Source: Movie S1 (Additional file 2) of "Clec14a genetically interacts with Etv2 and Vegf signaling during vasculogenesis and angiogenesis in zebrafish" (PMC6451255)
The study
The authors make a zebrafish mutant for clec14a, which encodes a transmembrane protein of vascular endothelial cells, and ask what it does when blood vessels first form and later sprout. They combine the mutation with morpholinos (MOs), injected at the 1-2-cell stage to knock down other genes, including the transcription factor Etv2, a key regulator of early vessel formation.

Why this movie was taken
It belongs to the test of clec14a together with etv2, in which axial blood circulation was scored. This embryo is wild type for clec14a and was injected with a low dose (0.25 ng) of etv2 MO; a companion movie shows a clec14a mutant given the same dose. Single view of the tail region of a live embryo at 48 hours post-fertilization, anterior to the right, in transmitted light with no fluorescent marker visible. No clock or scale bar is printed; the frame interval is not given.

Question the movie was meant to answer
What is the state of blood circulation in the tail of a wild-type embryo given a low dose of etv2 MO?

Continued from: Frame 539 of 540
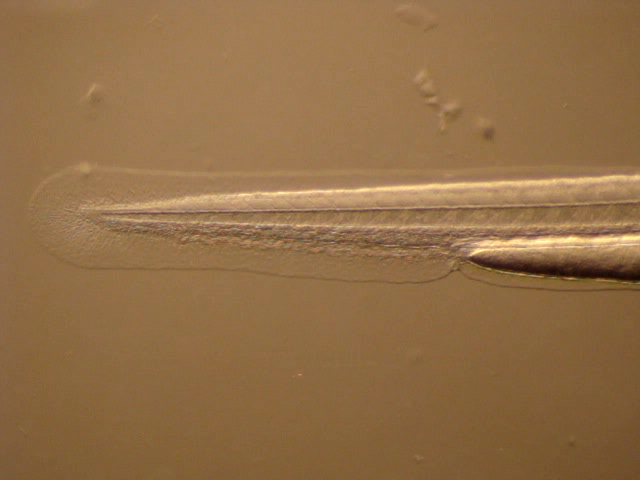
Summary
At 48 hours post-fertilization, a zebrafish tail normally carries heart-pumped blood tailward in the caudal artery beneath the notochord and back through the caudal veins. Etv2 specifies the endothelial precursors that build these vessels, so a low dose of etv2 morpholino should reduce that supply while Clec14a stays intact.

In this embryo the tail is well formed and blood circulates throughout the recording, from frame 1 to frame 539. Red cells in the artery move toward the tail tip, turn ventrally about four-fifths of the way from the vent to the notochord tip, and return headward in two channels, one below the artery and one along the scalloped ventral margin. Flow is pulsatile, with one beat about every 9.7 frames and some 55 beats in all. Arterial cells advance about a tenth of a muscle segment per frame between strokes and about half a segment at the peak (for example frames 3-5 against 7-9); venous cells vary only about twofold and lag by about a frame. At least seven intersegmental vessels carry slower flow, dorsally in some and ventrally in others. I saw no sustained stop, reversal or pooling, and the surrounding tissues held still. The frame interval is not given, so speeds and heart rate in real time are unknown.

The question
The movie answers it: axial circulation is present in the tail of this wild-type embryo given low-dose etv2 morpholino. Opposed arterial and venous streams, a shared pulse, the turn near the tail tip and the return path are all visible in the motion of the cells. Enough Etv2 activity therefore remained, with clec14a normal, to build open vessels joined in a loop.

The companion movie of a clec14a mutant given the same dose shows no comparable directed or pulsed flow in its tail. That contrast fits a role for Clec14a when Etv2 is limiting, but one embryo of each kind cannot give the frequency of circulation loss. Whether flow here is fully normal, or somewhat reduced, also stays open without an uninjected sibling.

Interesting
First, venous blood returns by an upper and a ventral channel separated by still tissue, including the fixed dark streak behind the yolk extension. In other embryos the caudal plexus splits into dorsal and ventral veins by about 42 hours (PMC6026200), so venous remodelling probably survived this dose. Confidence is moderate. A kdrl endothelial reporter with a gata1 red-cell reporter, imaged from 24 to 48 hours, would test it.

Second, intersegmental vessels already carry flow in both dorsal and ventral directions, as arterial and venous ones do in normal embryos (PMC8539546). This suggests that sprouting after axial assembly was not blocked. I am fairly sure of the flow, less sure of vessel identity. An arterial-venous double reporter, with counts of perfused vessels per embryo in mutants and wild types, would test whether clec14a loss impairs this step too.

Third, the venous pulse is weaker and slightly later than the arterial one, which probably reflects damping by compliant vessels and the plexus. High-speed filming with a known frame rate, in uninjected, low-dose and mutant siblings that still have flow, would show whether reduced Etv2 narrows vessels or slows blood before circulation is lost altogether.

